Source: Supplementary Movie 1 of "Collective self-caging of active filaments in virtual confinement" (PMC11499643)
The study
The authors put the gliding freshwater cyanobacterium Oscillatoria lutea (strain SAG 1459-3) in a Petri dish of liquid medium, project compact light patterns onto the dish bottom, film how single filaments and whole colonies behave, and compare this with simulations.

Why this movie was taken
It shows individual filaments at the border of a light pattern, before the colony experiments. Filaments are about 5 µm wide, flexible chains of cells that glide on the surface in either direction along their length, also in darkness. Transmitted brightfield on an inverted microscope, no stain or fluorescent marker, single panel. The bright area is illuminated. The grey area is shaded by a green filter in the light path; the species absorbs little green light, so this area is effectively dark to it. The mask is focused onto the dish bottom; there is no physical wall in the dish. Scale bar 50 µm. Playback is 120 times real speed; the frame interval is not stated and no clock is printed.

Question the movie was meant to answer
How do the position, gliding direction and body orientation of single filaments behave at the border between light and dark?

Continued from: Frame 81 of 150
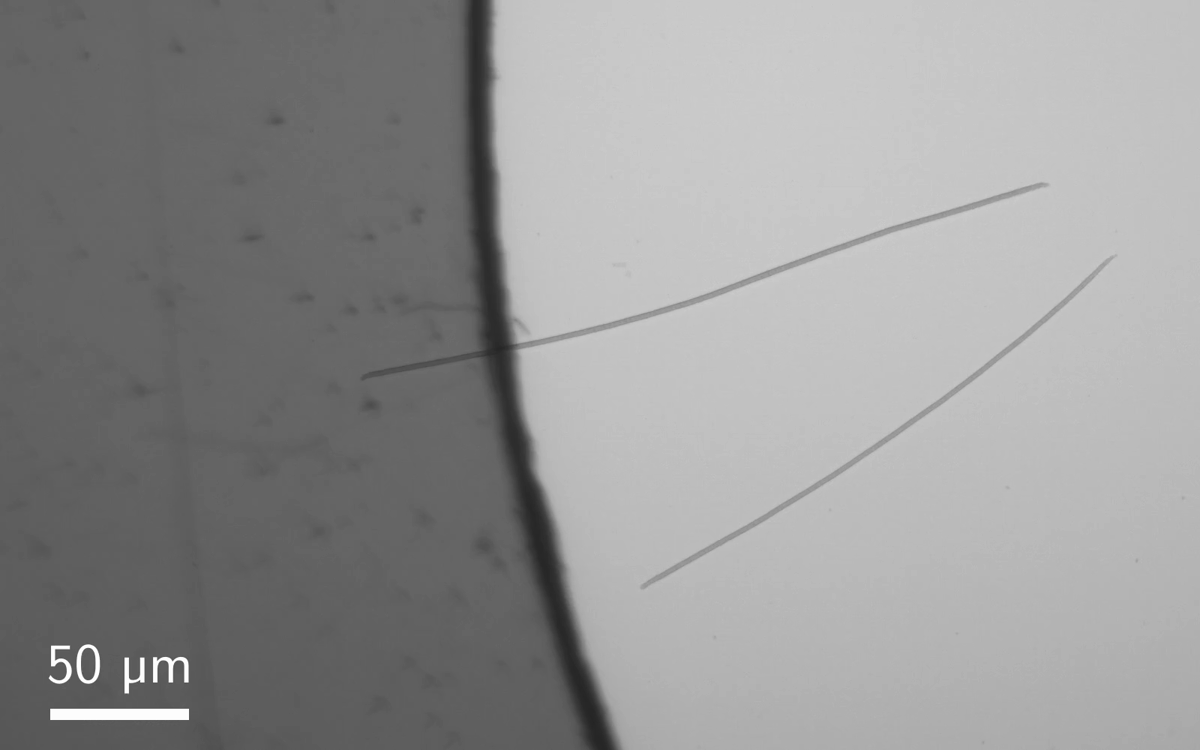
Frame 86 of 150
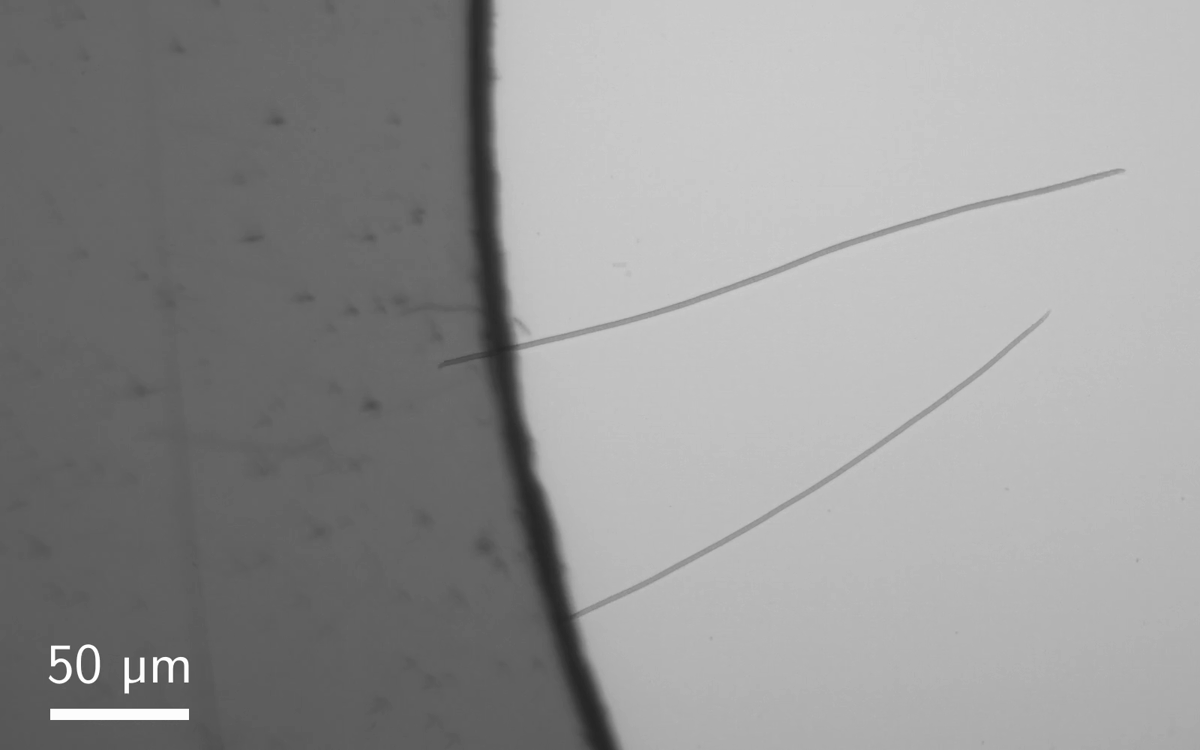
The second filament reaches the light-dark edge at undiminished speed, so it shows no sign of sensing the border ahead of contact, just like the first. Its lit rear advances about 32 µm, as fast as before, while its leading tip enters the dark rim, which may hide the very end. Its heading stays within roughly 10° of perpendicular, with only a few degrees of gentle turning.

The first filament withdraws another 28 µm at its steady pace, leaving only about 20 µm, under a tenth of the chain, shaded. Both filaments are now mostly lit, yet they drive in opposite directions, so the amount of light alone does not set polarity. Each chain may hold a stored direction, or its cells may distinguish a shaded front from a shaded rear; the frames cannot separate these.

The first filament's leading tip still switches sides between neighbouring frames, consistent with axial rotation while gliding.

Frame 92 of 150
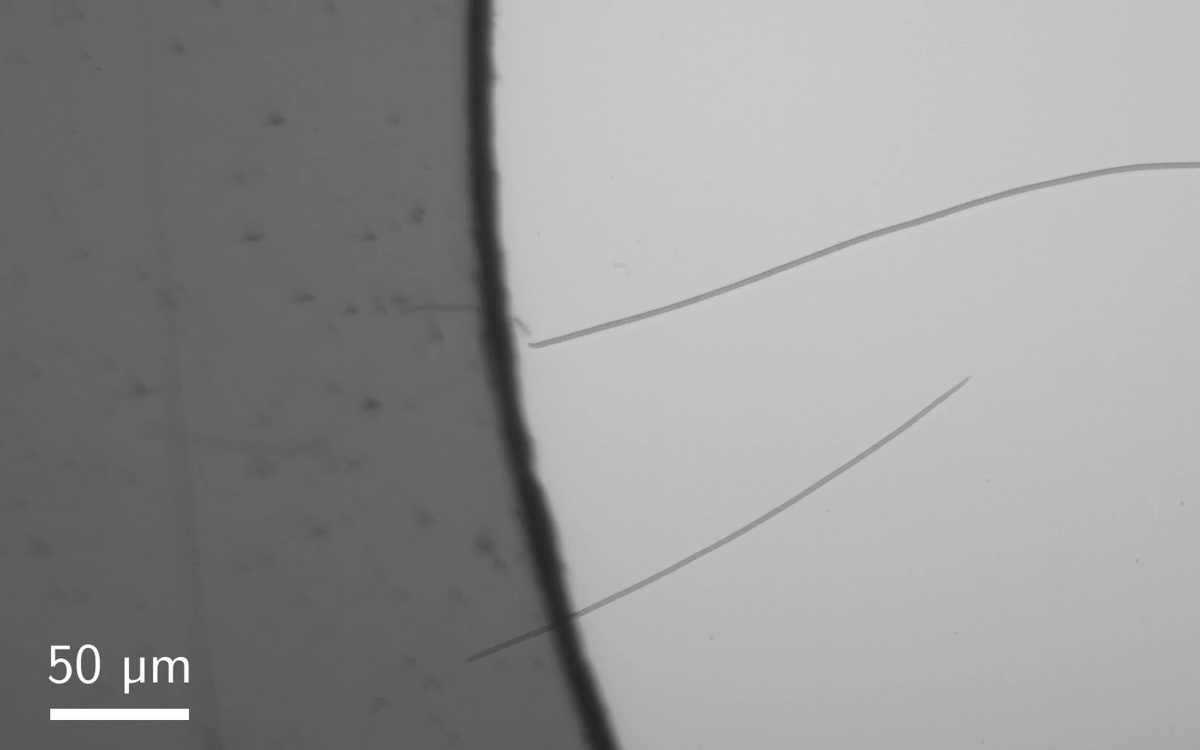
The second filament now drives its leading cells into the dark and, like the first, does not reverse on contact. About 36 µm of its body, roughly a sixth of the chain, is shaded, yet the lit rear has advanced about 38 µm at its earlier pace without buckling. The early shaded cells again fail to switch or brake the chain, and it enters along its existing curve without steering. Being shorter and somewhat faster than the first, this filament may help separate a fixed delay after entry from a threshold in shaded fraction.

The first filament completes its exit. Its rear clears the border around frames 89 to 90 and continues into the light at unchanged speed, while its front leaves view. Full re-illumination triggers neither a pause nor a second reversal, consistent with a response to light loss rather than to any change in light. Its flexible front keeps alternating in curvature, again consistent with axial rotation.

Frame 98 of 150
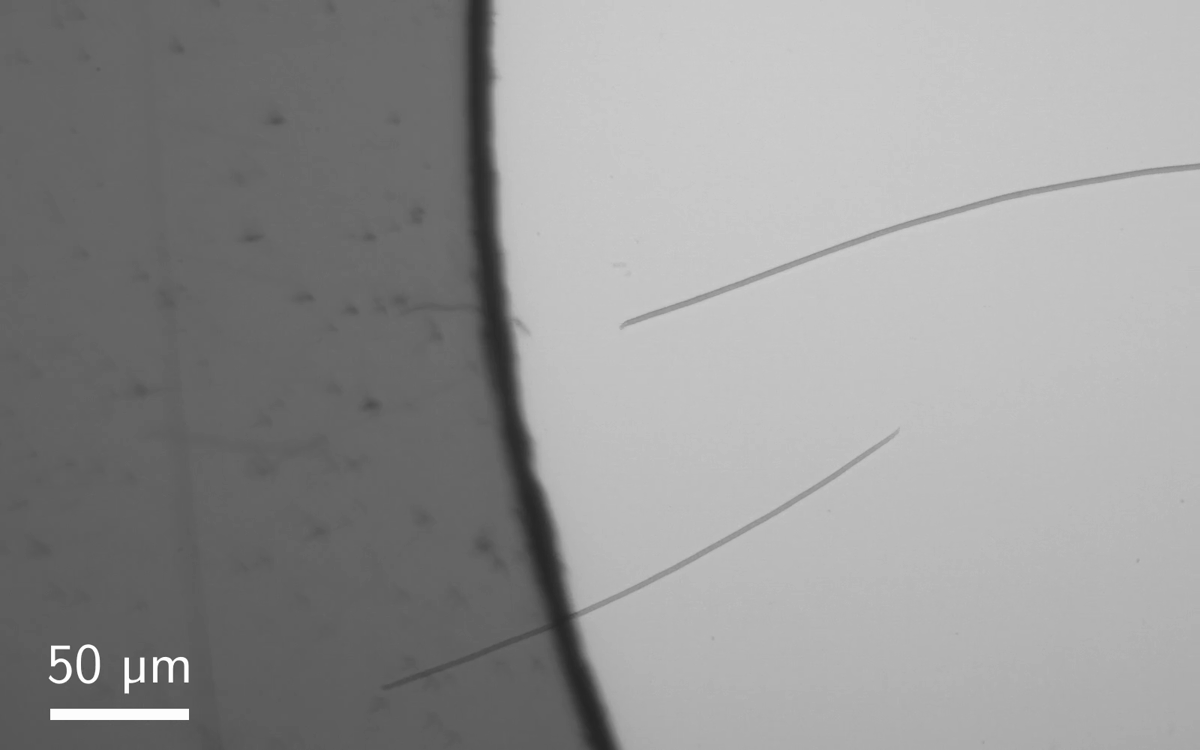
The second filament keeps pushing into the dark but is now losing speed. Its front and lit rear slow together, from about 6 µm per frame at the start to roughly 4 µm per frame at the end. About 70 µm of its body, a third of the chain, is shaded. The first filament, fully lit, glides away at an unchanged pace, so the slowing belongs to this chain. It may be the run-up to reversal seen in the first filament, with shaded cells pushing less or some already opposing the rest, but it has not turned back and spontaneous slowing remains possible.

If the slowing is the same process, it starts sooner after entry (about 10 frames versus 20) and at a smaller shaded fraction than in the first chain. That argues against one fixed delay or threshold, and may mean chains differ in sensitivity. The body still follows its tip's gentle curve without buckling or steering.

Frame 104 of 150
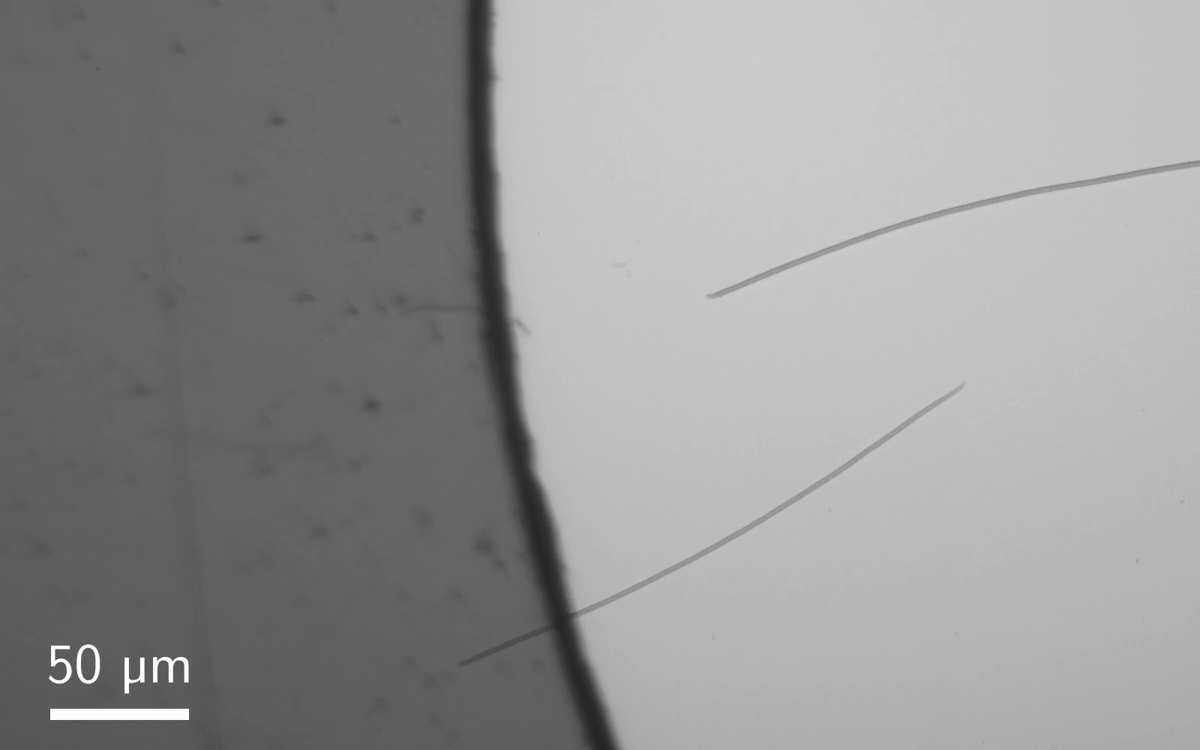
The second filament reverses too: its cells switch propulsion around frames 98 to 99, and the chain backs out along its own track with the lit end now leading. It pauses for about a frame, then both ends withdraw about 29 µm together, close to its inbound speed and without buckling, so the cells again probably switch nearly in concert. The earlier slowing now looks like the run-up to reversal.

Two of two filaments have turned back after entering the dark, at different times, which strengthens the case for a scotophobic response over chance or a dish-wide trigger. The second turned roughly 13 frames after entry with a third of its length (about 70 µm) shaded, against about 32 frames and 60% (150 µm) for the first. No single delay, shaded fraction or shaded length fits both; chains probably differ in sensitivity, or the switch is stochastic.

The first filament glides on steadily in light.

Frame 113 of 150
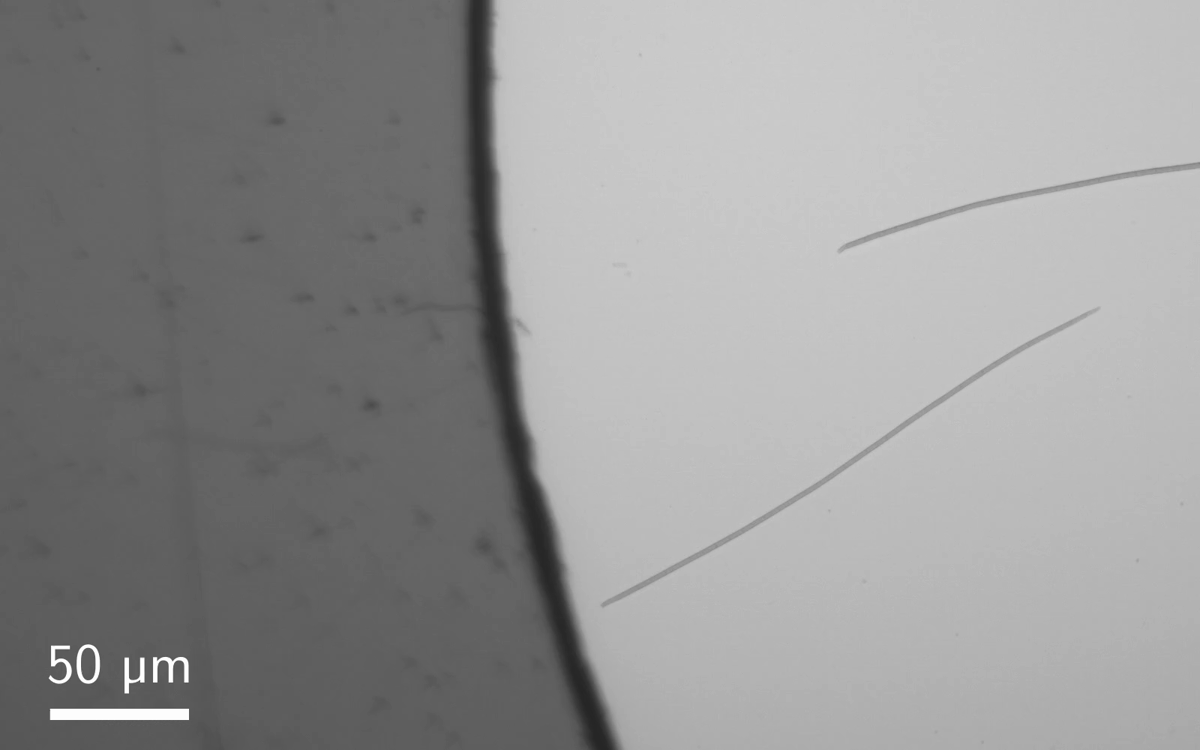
The second filament completes its escape: its cells keep the switched polarity and carry the chain fully back into light. Its rear crosses the border around frames 110 to 111, with neither a pause nor a second reversal, as in the first filament. Both of its ends travel about 55 µm, a little over 6 µm per frame, so propulsion has recovered to the inbound speed from before the slowing. Again the response seems to follow loss of light, not its return.

The outcome is that both filaments end up in the light by reversing, without turning their bodies. The second chain's rear leaves through its entry point. Its new front, far from the border, has turned about 10 to 15° clockwise off the inbound track and lies about 9 µm from it, while alternating between straighter and more bent. The first chain's new front left its track in the same sense, so a shared bias tied to axial rotation, or plain flexibility, fits better than steering by light.

The first filament, lit throughout, continues at about 5.5 µm per frame. Two filaments still cannot give the spontaneous reversal rate.

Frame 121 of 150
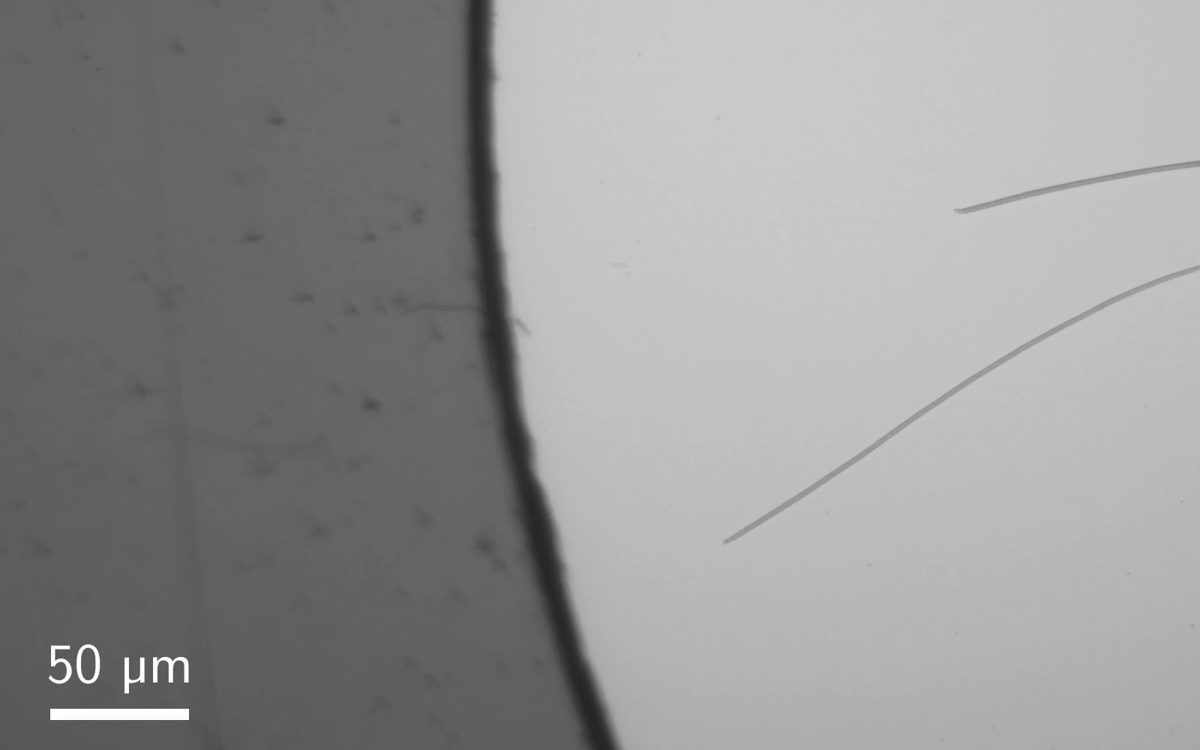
Both filaments hold the direction they adopted in the dark and carry themselves deeper into the light. The second chain's lit rear travels about 50 µm, roughly 6 µm per frame, and the first chain's about 44 µm, both unchanged. Their rears are now about 60 and 165 µm from the border, so the switched polarity outlasts the stimulus that probably set it.

This adds useful comparison time: across both chains, roughly 110 filament-frames of fully lit gliding contain no reversal, whereas both chains reversed within some 45 filament-frames after entering the dark. The sample is small, but it makes two coincidental spontaneous reversals less likely.

The second filament's front bends about 10° before leaving view, and the body follows the same curve. The bend occurs far from the border in fairly even light, so slight curvature of the flexible chain explains it better than steering. The first filament's rear tip still alternates in shape, as axial rotation would predict.

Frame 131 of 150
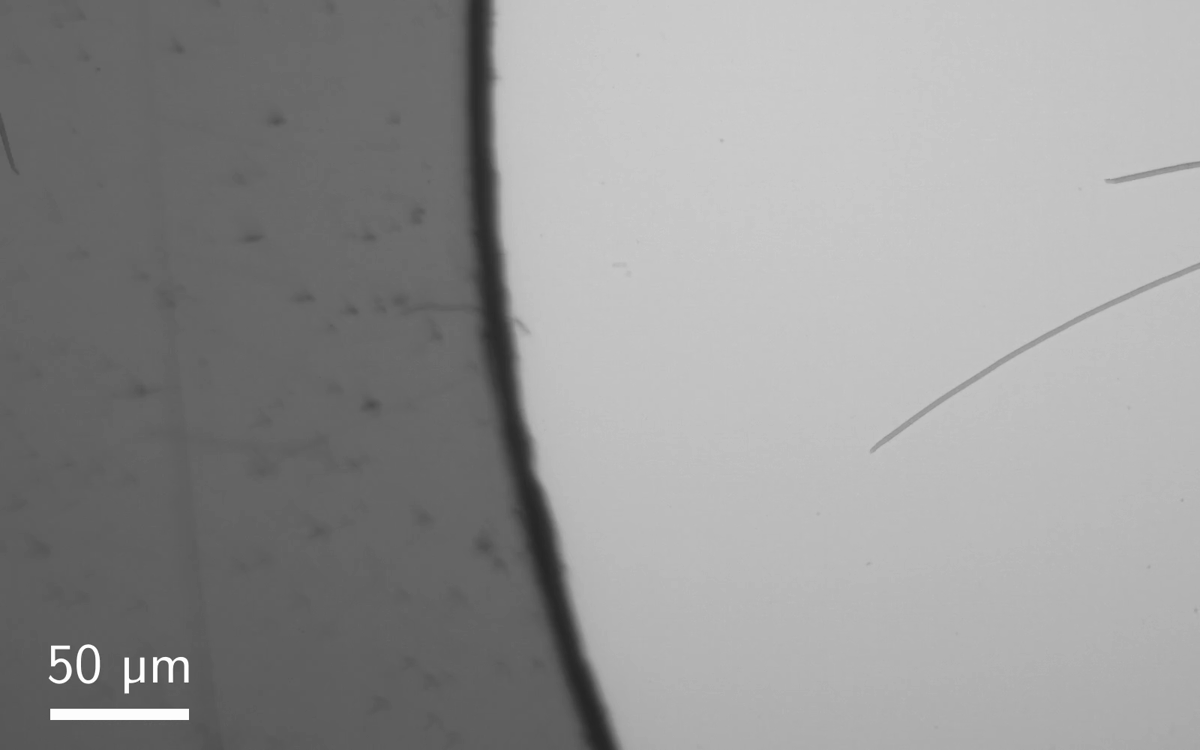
A third filament glides into view deep in the dark, about 165 µm from the border, so a fully shaded end can still advance. Roughly 20 µm of it appears between frames 129 and 131, lying nearly parallel to the border. The tip moves on by about 6 µm per frame while the body crosses the edge of view at a fixed place, so this is lengthwise gliding and not sideways drift. It agrees with the known ability of the species to glide in darkness, and fits the idea that a drop in light, rather than darkness itself, triggers reversal. How long this chain has been dark is unknown, and its rear is out of view.

The other two filaments keep their switched polarity. The second chain's rear travels about 62 µm and the first's about 55 µm, at unchanged speeds, leaving them roughly 120 and 220 µm from the border. That adds some 20 filament-frames of lit gliding without reversal. The second chain's rear follows the body's existing curve, so there is still no sign of steering.

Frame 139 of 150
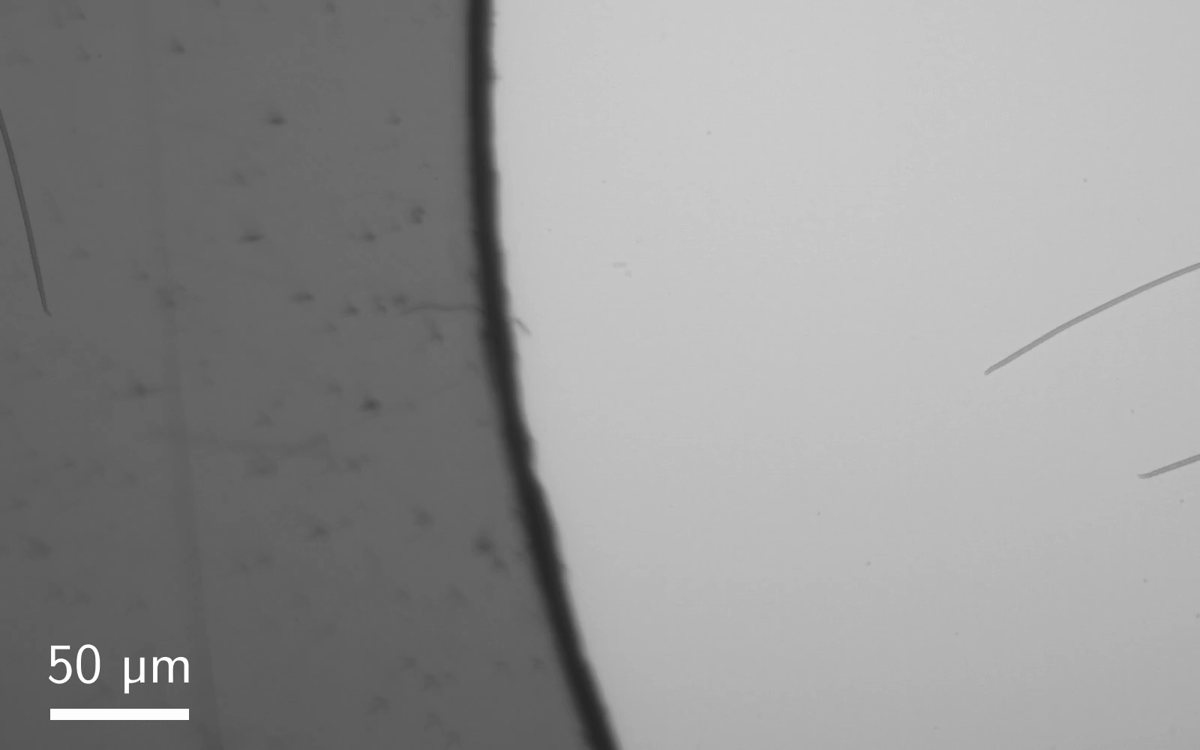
The third filament glides steadily in the dark, which settles its speed and direction: the end in view leads, advancing about 51 µm at roughly 6.5 µm per frame, at least as fast as the lit chains. Respiration or stored energy probably powers it. Sustained darkness therefore need not weaken propulsion, so the slowing before both reversals more likely reflected cells switching direction than shaded cells running short of power. Its heading stays nearly parallel to the border, about 160 µm away, so it shows no sign of steering toward the light.

The second filament keeps withdrawing, its rear travelling about 50 µm at the usual speed. The first glides out of view without reversing again.

Another chain, probably a fourth filament, enters through the light, heading toward the dark at only about 4 µm per frame. Speed evidently varies even among lit chains. Its leading tip is still some 215 µm from the border, too far to test a response there.

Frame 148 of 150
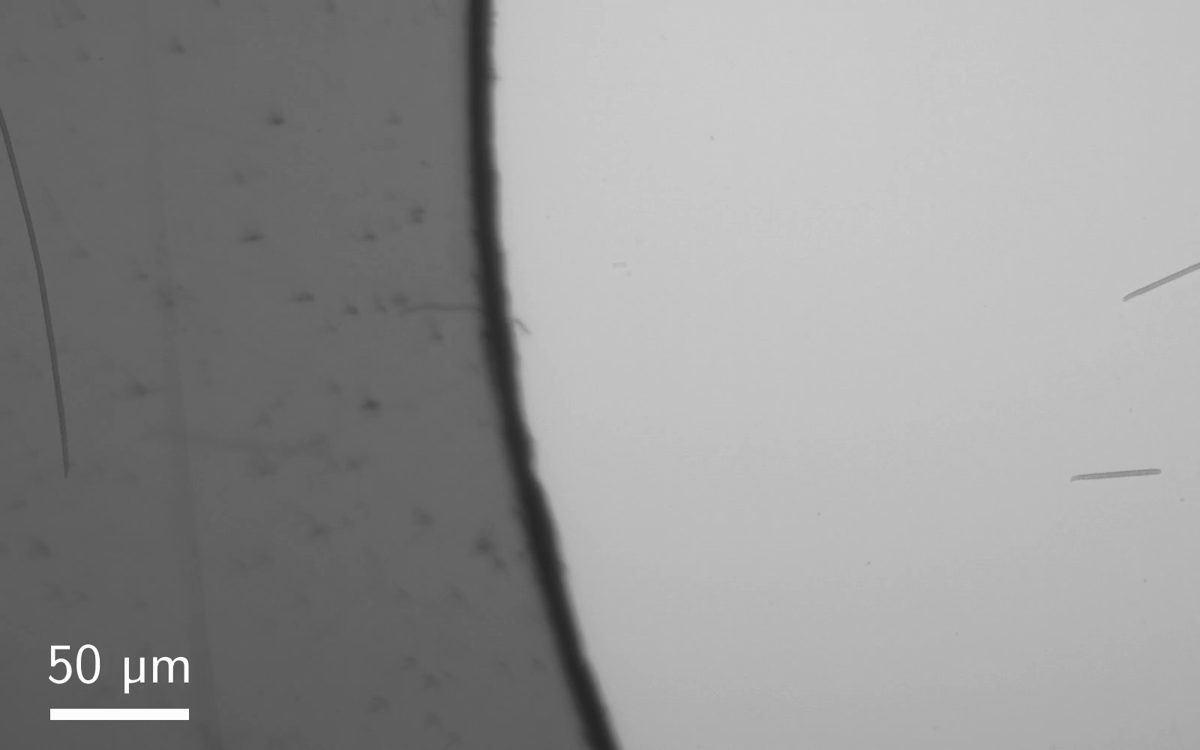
The system nears its end with each chain keeping its gliding direction, in light or dark. The third filament, now showing at least 130 µm of body, advances another 58 µm in shade at an unchanged 6.5 µm per frame. It has made roughly 19 frames of dark gliding without reversing, which favours a drop in light as the trigger over darkness itself, though one chain cannot prove it. The second filament keeps withdrawing through the light, about 56 µm without reversal.

The fourth filament proves very short, about 32 µm, so perhaps a broken-off piece or hormogonium. It covers only 25 µm, almost stalling at about 1 µm per frame around frames 140 to 142 before recovering to over 3, so slowing need not lead to reversal. Its heading swings about 15° clockwise, partly by pivoting as a whole, probably because few cells anchor it to a track. Still about 190 µm from the border, it gives no evidence of steering by light.

